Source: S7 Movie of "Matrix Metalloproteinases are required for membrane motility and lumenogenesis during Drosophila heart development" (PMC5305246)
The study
The authors use fly embryos lacking one or both matrix metalloproteinases (secreted Mmp1, membrane-anchored Mmp2), which digest extracellular matrix, and test what these enzymes do as the heart forms. Heart cells (cardioblasts) lie in two rows, one on each side of the embryo, that move collectively towards the dorsal midline.

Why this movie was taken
It is the mmp2 loss-of-function mutant in a set of live movies of cardioblast migration that also covers wildtype, mmp1 and double mutants. Green is tail-up-GFP, a nuclear marker used to see cardioblast nuclei; red is Moesin-mCherry, an actin-binding marker driven by mef2-GAL4 in heart and body wall muscle cells, used to see cell outlines and protrusions (thin filopodia, sheet-like lamellipodia) at the leading edge. Single panel, posterior to the right. Each frame is a confocal projection of a 20–30 µm stack at 1 µm steps, one per minute; printed clock 0 to 29 min. Scale bar 25 µm.

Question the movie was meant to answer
How do the cardioblasts and their leading edges behave over time in an embryo without Mmp2?

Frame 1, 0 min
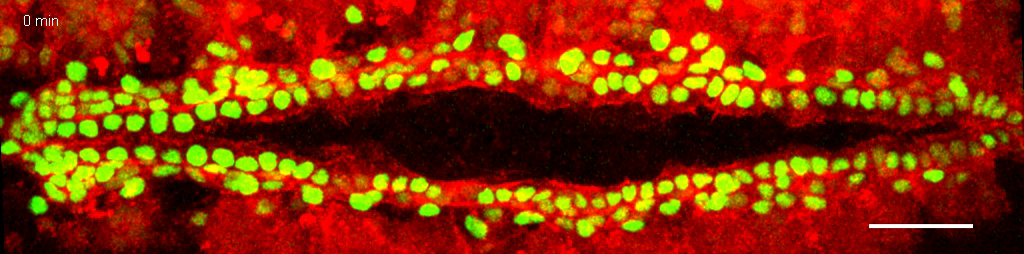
The embryonic fly heart is being assembled from two opposing rows of cardioblasts, which travel as connected sheets toward the dorsal midline, where in normal development they meet their partners and enclose a lumen. Each cardioblast keeps contact with its row neighbours while its free edge extends actin-based filopodia and lamellipodia that explore the space ahead. Extracellular matrix around the cells provides adhesion and signals, and Mmp2, held at the membrane and in cultured cells also released from it (PMC5353688), would normally trim it. This mutant asks whether migration and leading-edge activity need that trimming.

Migration is well under way but unfinished. The rows lie close together toward both ends; mid-embryo their margins are still about 21 µm apart and their nuclei 26–31 µm, so the remaining opening is lens-shaped. The space between them is dark probably because the amnioserosa there does not express the mef2-driven Moesin reporter. Tail-up nuclei form mostly single-file rows, with dimmer nuclei, often in twos, at intervals in both; one dim stretch mid-embryo looks like an interruption. The spacing recalls the repeat of four Tinman and two Seven-up cardioblasts (PMC11947472), so these may be Seven-up cells with less tail-up. The scattered nuclei lateral to the rows are probably mainly pericardial cells. Moesin marks a continuous margin ahead of the nuclei, and in the close-up it bears short, blunt projections on one side and a few pointed ones on the other. The cardioblasts are therefore polarised toward the midline without Mmp2; one frame cannot show whether they advance normally.

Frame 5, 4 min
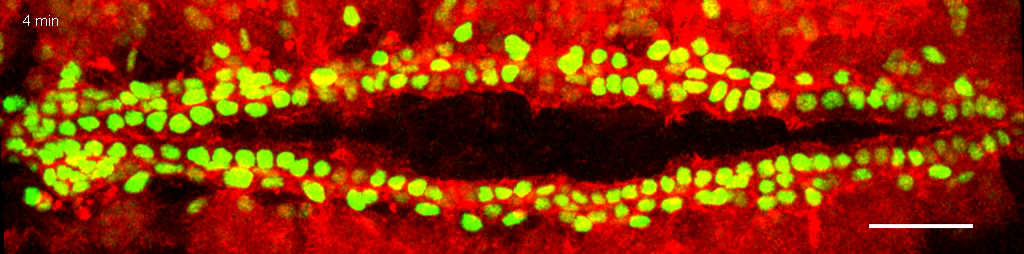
The cardioblasts are still closing on the midline, slowly and unevenly along the rows. Just posterior to mid-embryo the Moesin-lined margins come 2–3 µm closer and the facing tail-up nuclei about 2 µm, so cell bodies there follow their edges almost in step. The slit also narrows slightly toward its posterior end. In the widest region both margins and nuclei gain only about 1 µm or less. Four minutes is too short for a reliable speed.

The leading edges are active without Mmp2. In the posterior half, small clusters of actin-rich spikes appear and change from minute to minute on both rows, with broader bulges between them, probably through local actin polymerisation and retraction. They remain short, and none bridges the wide opening. Both rows stay continuous, so neighbour adhesion appears to hold. At the anterior end nuclei jostle and change shape, but the facing rows stay separate, with Moesin-rich margins between them.

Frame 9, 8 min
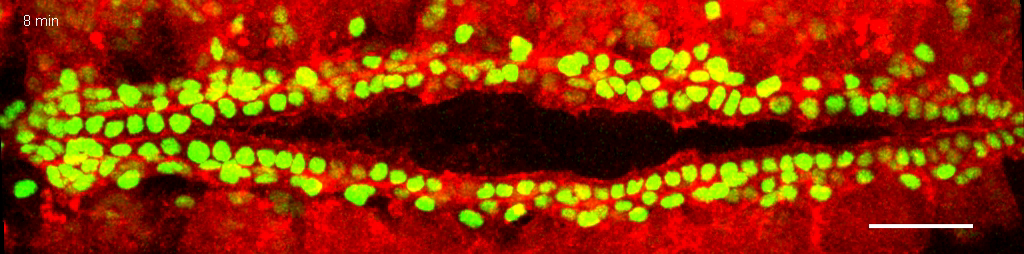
The cardioblasts are now closing the gap from its ends inward, and their leading edges are beginning to meet. In the posterior half, Moesin-rich protrusions from the two rows converge until, by 8 min, they appear to bridge the slit faintly and cut off a small pocket behind the main opening. Further anterior, a pointed protrusion extends at about 7 min and the opposing margin bulges toward it, leaving a narrow neck. The bridge probably reflects filopodial or lamellipodial contact, though overlap in the projection could mimic touching, and one minute does not show that it is stable.

The anterior end of the slit also shortens as thin Moesin-lined processes spread into it. Cell bodies keep pace where the slit is narrow: posterior of mid-embryo the facing nuclei converge by about 2 µm, nearly as much as the margins. Only in the widest region do edges gain ground alone, by 1–2 µm with little nuclear movement. Without Mmp2, cardioblasts can still reach toward the opposite row.

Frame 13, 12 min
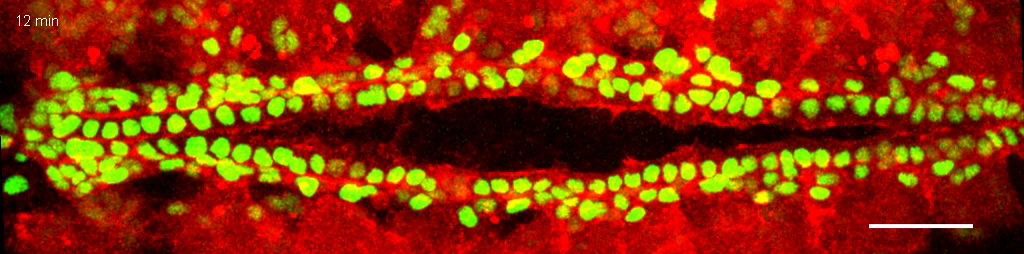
The cardioblasts keep narrowing the gap, but the apparent bridge between them does not last. The posterior pocket joins the main opening again by 11 min, leaving one continuous slit at 12 min. So the 8 min bridge was either brief exploratory contact or overlap in the projection, not the start of stable adhesion. In the meantime short Moesin-rich protrusions still form and change along the posterior margins, so actin turnover at the leading edge continues without Mmp2.

In the anterior half of the wide opening the two margins come roughly 2 µm closer and the facing nuclei converge by the same amount. Cell bodies there are now moving in step with their edges, which they had not done over the previous four minutes. The rows advance as linked sheets despite the dim stretch in one nuclear row. Anteriorly, nuclei shuffle and change shape, but a Moesin-rich boundary still separates the facing rows.

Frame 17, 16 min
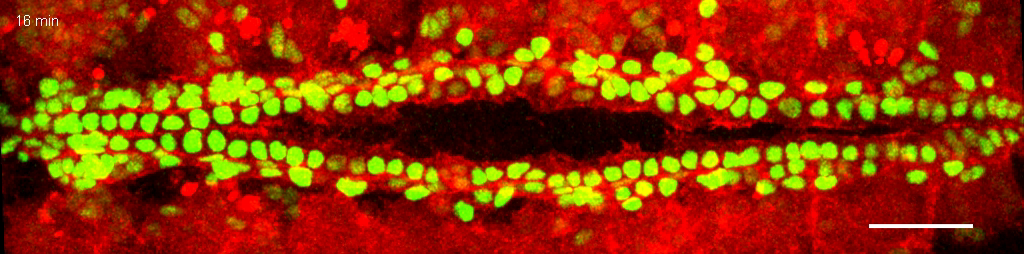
The cardioblasts close faster in these four minutes than in any earlier interval. Mid-embryo, the Moesin-lined margins draw 2–3 µm nearer each other and the tail-up nuclear rows about 1.5–2 µm, so bodies move along with their edges, slightly behind them. Most of the movement is in one row, and the body wall beside that row shifts almost as far. The cells are therefore probably carried partly by wider tissue movement or embryo drift, and the relative approach is the safer measure.

Just posterior to the wide opening, spiky Moesin-rich protrusions from 14 min on narrow the slit, and by 16 min they appear to span its neck, leaving a thin dark remnant behind. Further back, Moesin signal also covers the site of the 8 min bridge again from about 14–15 min. These could be renewed contacts, but the first bridge reopened, so stable adhesion is not yet shown. Mid-embryo, a small spike disappears and re-forms within minutes while broader lobes spread beside it, so without Mmp2 the edges keep cycling between extension and retraction as the rows advance.

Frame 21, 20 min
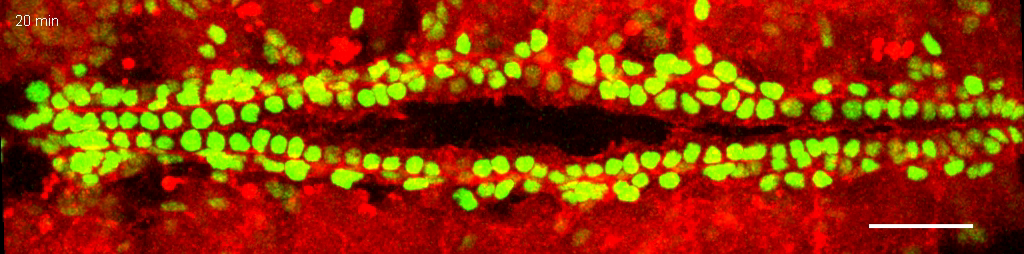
The cardioblasts keep closing the mid-embryo gap, now with their edges gaining slightly more ground than their bodies. The Moesin-lined margins draw 1–2 µm closer while the facing tail-up nuclei converge by less than 1 µm. Further posterior, nuclei still converge by nearly 2 µm, so the advance remains uneven along the rows. Both nuclear rows and the body wall beside them shift the same way, indicating drift as well as migration.

The edges remain exploratory without Mmp2. Beside the dim stretch of nuclei thin spikes appear by 17 min, fade, and one is present again at 20 min, while a blunt projection grows from the opposite row after 18 min. Neither crosses the opening, and probably each reflects local actin assembly and retraction.

At the posterior neck, Moesin signal spans the slit throughout these four minutes, unlike the earlier bridge that reopened. The contact may therefore be stabilising, though projected overlap remains possible, and a thin slit still separates the rows behind it.

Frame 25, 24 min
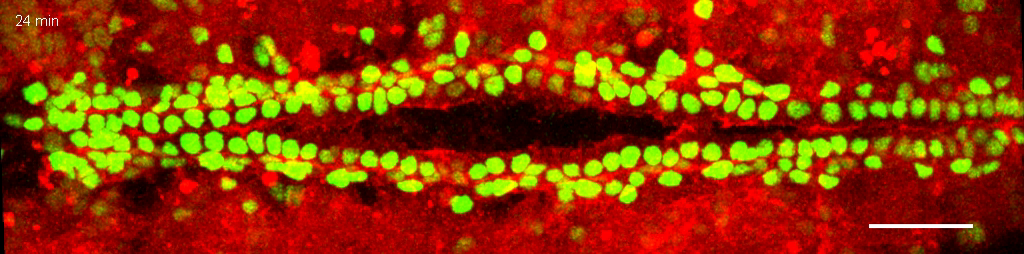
The cardioblasts close the mid-embryo opening more slowly. The Moesin-lined margins and the facing tail-up nuclei each come only about 1 µm closer there, near the limit of what these frames resolve, so neither edges nor bodies clearly lead.

Without Mmp2, the edges still make long but short-lived protrusions. Toward the anterior end of the opening, thin oblique Moesin-rich processes appear by 21 min and form a branched group reaching toward the opposite row at 22 min. By 24 min they have thinned to one slender strand about 8 µm long. Spikes along the mid-embryo margin also rise and shrink within a minute or two. Probably actin is assembled and dismantled quickly, with no lasting contact visible there. Nearby, one nucleus elongates toward the midline, perhaps squeezed between its neighbours as the row packs.

At the posterior neck, Moesin signal stays across the slit throughout, and the slit behind it starts slightly further back. This strengthens the case for stabilising contact, although the projection cannot prove adhesion.

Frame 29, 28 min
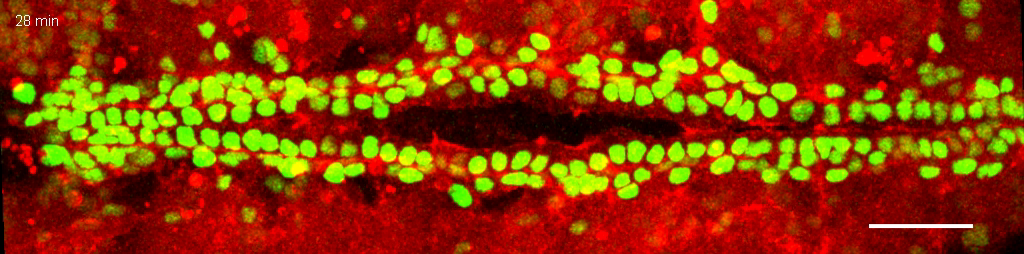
The cardioblasts are closing the opening with bodies and edges together. At its anterior end and mid-embryo the facing tail-up nuclei converge by roughly 2 µm, mostly through one row's shift. That row now moves further than the body wall beside it, so this is probably more than drift. Mid-embryo, the margins gain only 1–2 µm, no more than the bodies behind them, while Moesin signal fills more of the space at the anterior end.

Behind the posterior neck, the slit is still clear at 25 min but shrinks to a hairline by 28 min. Facing nuclei beside its anterior part come about 1 µm closer while those further back hardly move. Body movement and edge spreading may therefore both contribute, next to a contact that has now persisted for over ten minutes. Elsewhere thin spikes still come and go, including one about 3 µm long from the mid-embryo margin at 26 min, so edges remain dynamic without Mmp2.

The elongated nucleus noted at 24 min now resolves into a dimmer and a brighter part, so it may be two nuclei overlapping in depth rather than one squeezed nucleus. The wide opening remains unclosed, and whether a normal lumen forms cannot be judged here.

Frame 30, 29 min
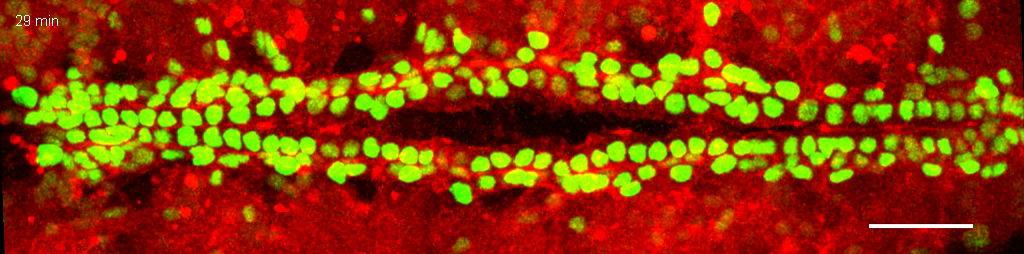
The cardioblasts barely advance in this last minute. The mid-embryo Moesin-lined margins come closer by about 1 µm at most, while the facing tail-up nuclei converge by about half that; neither exceeds measurement noise by much. A dark slit about 10 µm wide remains there. Behind the posterior neck, where Moesin still spans the slit, the hairline gap persists, so that stretch is nearly apposed rather than sealed.

At the anterior end, crowded nuclei shift, and several flattened ones merge into one large oval outline. This is most likely overlap in depth as cells jostle, not fusion, and Moesin signal still runs between the neighbouring groups.

Over the 29 minutes, cardioblasts without Mmp2 keep their rows connected, extend transient actin-rich protrusions and narrow the opening unevenly, with nuclei and margins both converging by roughly 10–12 µm mid-embryo. Mmp2 is therefore not strictly required for edge activity or midline-directed movement. The neighbouring body wall moves too, so part of that movement may be passive, and this movie alone cannot show whether speed, protrusion number or later lumen formation is normal.

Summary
Cardioblasts travel toward the dorsal midline as two connected rows, each extending actin-rich protrusions ahead of its cell bodies. Moesin and tail-up report edges and nuclei. At 0 min the rows are close at both ends, with margins up to about 21 µm apart mid-embryo; by 29 min about 10 µm of open slit remains. The facing nuclear rows converge by about 10–12 µm, as much as the margins, so bodies keep pace with edges. Edges gain ground alone only locally and briefly, as in the widest region from 4 to 8 min.

Closure is uneven, and mid-embryo it is fastest from 12 to 16 min. A faint posterior bridge appears at 8 min and reopens by 11 min; that site is covered again from about 14–15 min. A separate neck, about 25–30 µm further anterior, is spanned from 16 min and stays so, while the slit behind it thins to a hairline by 28 min. Spikes elsewhere come and go within minutes, probably through rapid actin assembly and retraction. Matching across the midline and lumen formation lie beyond the movie.

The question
The movie answers this partly. Without Mmp2, cardioblasts still advance toward the midline in continuous rows, seen by comparing 0, 16 and 29 min. The mid-embryo margins approach at about 0.4 µm per minute, both sides combined. From a similar opening of about 20 µm, the wildtype movie closes at about 0.6 µm per minute. Published wildtype cardioblasts move about 23 µm per hour, roughly 0.4 µm per minute for each row (PMC13227416). Closure here may thus be somewhat slow, though far less disrupted than in the mmp1 movie, where one row has a wide gap. Leading edges stay active: spikes and lobes appear and vanish, notably at 16 to 17, 20 and 21 to 24 min. Short spikes look somewhat fewer than in the wildtype movie, about 6–8 against 9–12 per 100 µm of margin, but the area they cover is not consistently smaller. So Mmp2 is not strictly required for edge activity or collective movement. Whether speed or protrusion number is truly reduced needs more embryos; each comparison is one embryo with different brightness.

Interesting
1. Contacts have different fates: one bridge reopens within about three minutes and is covered again a few minutes later, while the neck contact persists over ten. In wildtype, filopodial contacts between opposing cardioblasts last from seconds to over five minutes (PMC11947472), so both fates may be normal. Confidence is moderate to low because projection can mimic touching. Label the rows differently, or image E-cadherin in unprojected stacks.

2. One row contributes most of the mid-embryo convergence, about 7–10 µm against 2–4 µm, and the body wall beside it moves about 6 µm. Much of its displacement is therefore shared with neighbouring tissue, through drift or dorsal closure, which is thought to carry cardioblasts passively until the rows are almost in contact (PMC11947472). The body wall moves with a similar side difference in the wildtype movie, so the asymmetry is probably not an Mmp2 effect. Track both rows relative to the epidermis in several embryos to isolate active migration.

3. The dim mid-embryo stretch in one nuclear row is probably not a defect. Dim nuclei, often in pairs, recur in both rows here and in the wildtype movie, as expected if Seven-up cells in the four-to-two repeat of Tinman and Seven-up cardioblasts (PMC11947472) express less tail-up. The recurrence is clear; the cell identity is a guess. Stain for Seven-up and tail-up together and count Mef2-positive nuclei in 3D.

